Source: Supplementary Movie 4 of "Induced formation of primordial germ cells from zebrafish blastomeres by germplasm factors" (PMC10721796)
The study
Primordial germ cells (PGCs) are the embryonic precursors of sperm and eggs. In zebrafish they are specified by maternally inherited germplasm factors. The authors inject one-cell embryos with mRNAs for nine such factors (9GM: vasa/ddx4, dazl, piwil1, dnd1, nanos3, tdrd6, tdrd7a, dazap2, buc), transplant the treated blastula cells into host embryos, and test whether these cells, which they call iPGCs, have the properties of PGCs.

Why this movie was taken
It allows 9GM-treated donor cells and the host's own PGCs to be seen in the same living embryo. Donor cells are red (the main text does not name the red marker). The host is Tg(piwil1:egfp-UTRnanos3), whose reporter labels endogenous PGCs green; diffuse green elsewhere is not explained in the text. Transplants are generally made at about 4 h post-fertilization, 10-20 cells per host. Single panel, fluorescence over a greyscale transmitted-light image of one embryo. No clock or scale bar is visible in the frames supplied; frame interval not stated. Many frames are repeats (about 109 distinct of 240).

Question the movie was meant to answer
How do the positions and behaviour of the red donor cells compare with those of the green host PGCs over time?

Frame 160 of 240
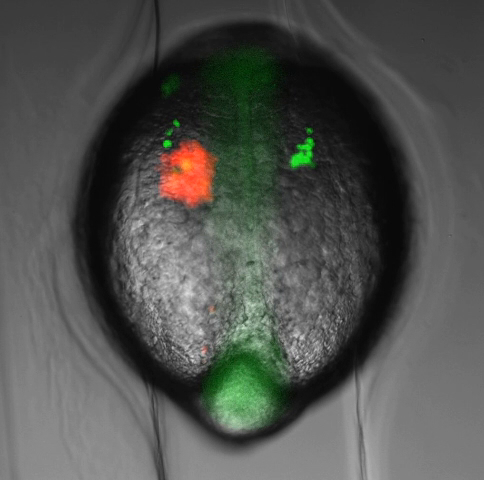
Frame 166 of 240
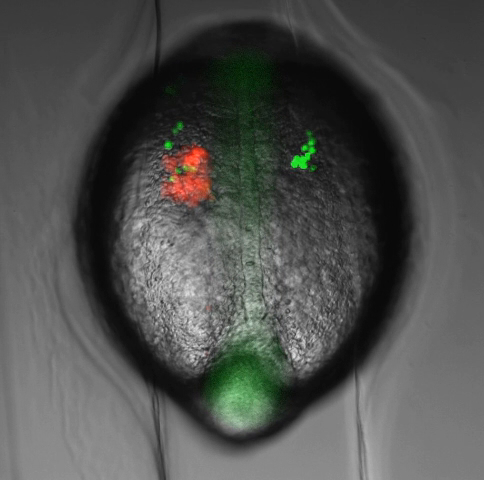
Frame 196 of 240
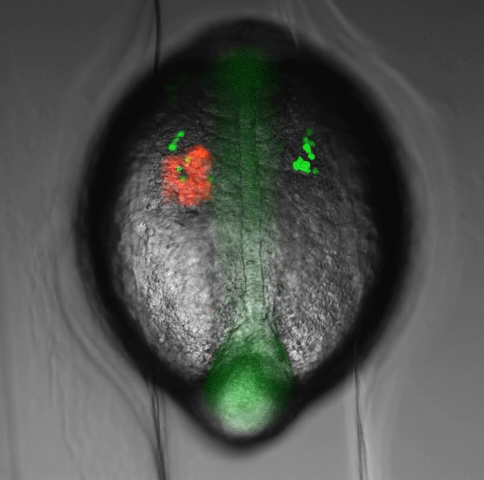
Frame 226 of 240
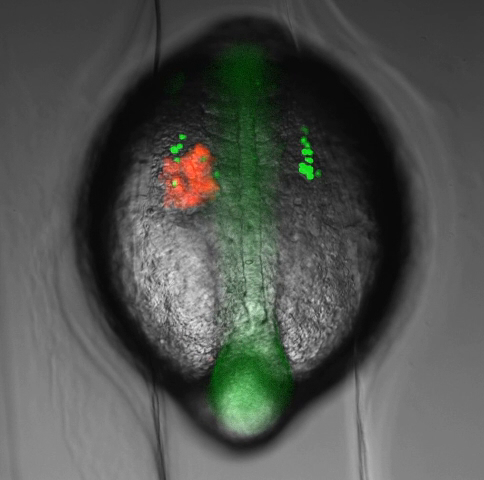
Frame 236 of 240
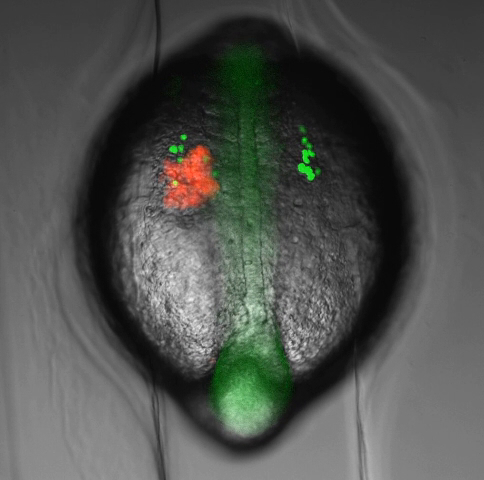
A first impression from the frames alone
Host PGCs gathered in the middle of the donor mass disperse outward to its different margins. At frames 168-182 about four EGFP spots form a short band across the middle of the donor mass. By 226-236 they have spread out: one is in the anterior notch, one in the anterior-medial lobe, one at the medial edge bulging toward the axis, and one lateral. The directions diverge, so a common tissue drift does not explain them. The donor mass stays whole meanwhile. This looks like host germ cells being sorted out of a self-cohesive donor population, or repelling one another, rather than the two populations mixing as equals. If real, it suggests that donor cells and native PGCs differ in adhesion or motility even though they share a site. Four cells searching independently could produce the same pattern by chance, and the medial track is faint midway.

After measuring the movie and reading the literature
Four host germ cells separate inside donor cluster
In one zebrafish embryo, four of the host's own germ cells moved apart inside a mass of transplanted donor germ cells over about 45 minutes, no more than ordinary persistent wandering would give, so there is no need to suppose that the donor cells push them out.

Primordial germ cells reach the gonad region by crawling as single cells and gather in loose groups on each side. In this embryo a large mass of induced donor germ cells occupies one side, with host germ cells inside it. The first reader saw four host cells disperse from a band to the margins and suggested sorting out or repulsion. No depth data, control donors, second mixed embryo or adhesion measurement exists here, so the cause cannot be tested; only the movement can.

The separation is real for 4 of 4 cells in one embryo. They can be followed through ten images, about 45 minutes if images are 5 minutes apart as the printed panel implies. Spread grows from 8.7 to about 20 pixels, in different directions after the mass's own drift is removed, and the linking is the cheapest one at every step. 'Outward to different margins' is too tidy. Two of four leave the mass, one stays in a lobe, and one starts near the edge, enters the middle and returns.

The start is also uncertain: the crisp band is first seen just after a focus or exposure step. Earlier, visible host spots had spread and apparently drawn together again, the anterior one moving inward for 50 minutes. Blur makes those identities insecure, so this is supporting evidence only.

Ordinary wandering is enough. A persistent walk built from these cells' own steps and turns gives similar spread (p=0.25) and outward shift (p=0.22), whichever cell is left out. Four points placed at random in the mass would be equally spread. A memoryless walk does fall short (p=0.02), so persistence is needed; published models of zebrafish germ cells include it. With four cells these tests are weak and cannot exclude sorting.

One measurement favours a donor effect: neighbours inside the mass go from touching to about 20 pixels apart, while host cells on the donor-free side stay packed. Few cells diluted among many donor cells would do the same. The packing on the other side speaks against general repulsion. None of four other movies can test this.

The paper prints the embryo in Supplementary Fig. 1d and says only that both populations migrated together. Motile germ cells moving relative to one another in clusters are already described, and dnd1 dose is known to change induced germ cell motility. I conclude that the dispersal is real, partly misdescribed, and best read as individual migration (about 65%); sorting remains possible at about 15%.

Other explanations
1. Sorting of host PGCs out of a cohesive donor mass, about 15%. For: 3 of 4 move outward, 2 of 4 leave the mask, the mass stays whole, and the sides differ in neighbour distance. Against: 1 of 4 enters the centre and returns, C stays inside, the earlier anterior spot moved inward; persistent wandering suffices. Needed and not available: native and untreated donors, adhesion, 3D.
2. Mutual repulsion of host PGCs, about 3%. For: neighbour distance rises within the mass. Against: host PGCs on the other side stay packed, and B approaches the outside trio.
3. Attraction to the gonad site, about 12%, can combine with the main reading. For: B joins an anterior-posterior column like the right-side chain, which lengthens (8.5 to 11.6 px) and narrows (6.0 to 4.4 px). Against: 2 of 4 (C, D) move medially.
4. Depth or focus, about 5% as the whole account: the step at 158-166 affects the start, but the later tracks are smooth. Red dips at B (ratio 0.22-0.44 in most images) suggest a gap between donor cells; C (often about 1) gives no such sign and may lie above or below.
5. Tissue drift alone: excluded by diverging tracks after subtracting the mass centroid.

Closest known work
Nearest: PMC4837475 (opened, passages). Zebrafish PGCs at the gonad site remain motile and move relative to each other; modelled as persistent random walkers with adhesion and reflecting barriers. Same: individual, persistent movement in a cluster. Differs: native PGCs only, 24-34 hpf.
PMC12967139 (opened, passages): native donor and host PGCs have similar speeds; iPGCs given more dnd1 move faster and further. Differs: host PGCs within an iPGC mass are not described in the passages read.
PMC8260996 (opened, review, passages): PGCs turn from barriers and E-cadherin-depleted clones; Dnd lowers E-cadherin. A possible sorting mechanism, untested here.
Abstract only: PMC7479147 (Drosophila PGC cluster dispersal by radially directed migration); PMC7588466 (E-cadherin and PGC protrusions).
Source: PMC10721796.
Left as new: only the setting, host PGCs moving among a large iPGC mass, in one embryo.

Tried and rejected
Counting raw file frames as time points (only 32 images). Linking single cells back through the 158-166 step (blurred spots may hold more than one cell). Lower detection thresholds (donor bleed-through peaks at DoG 15-25). First right-side spread counted stray peaks; redone in a smaller window. Memoryless null (p=0.02) went against wandering; it ignores persistence (mean cosine of turn 0.50, n=30), so a correlated walk was run (p=0.25). Swapping A and B did not remove the inward excursion. Mask-based escape depends on threshold and focus. Six searches found no report of host PGCs sorting out of an iPGC mass.

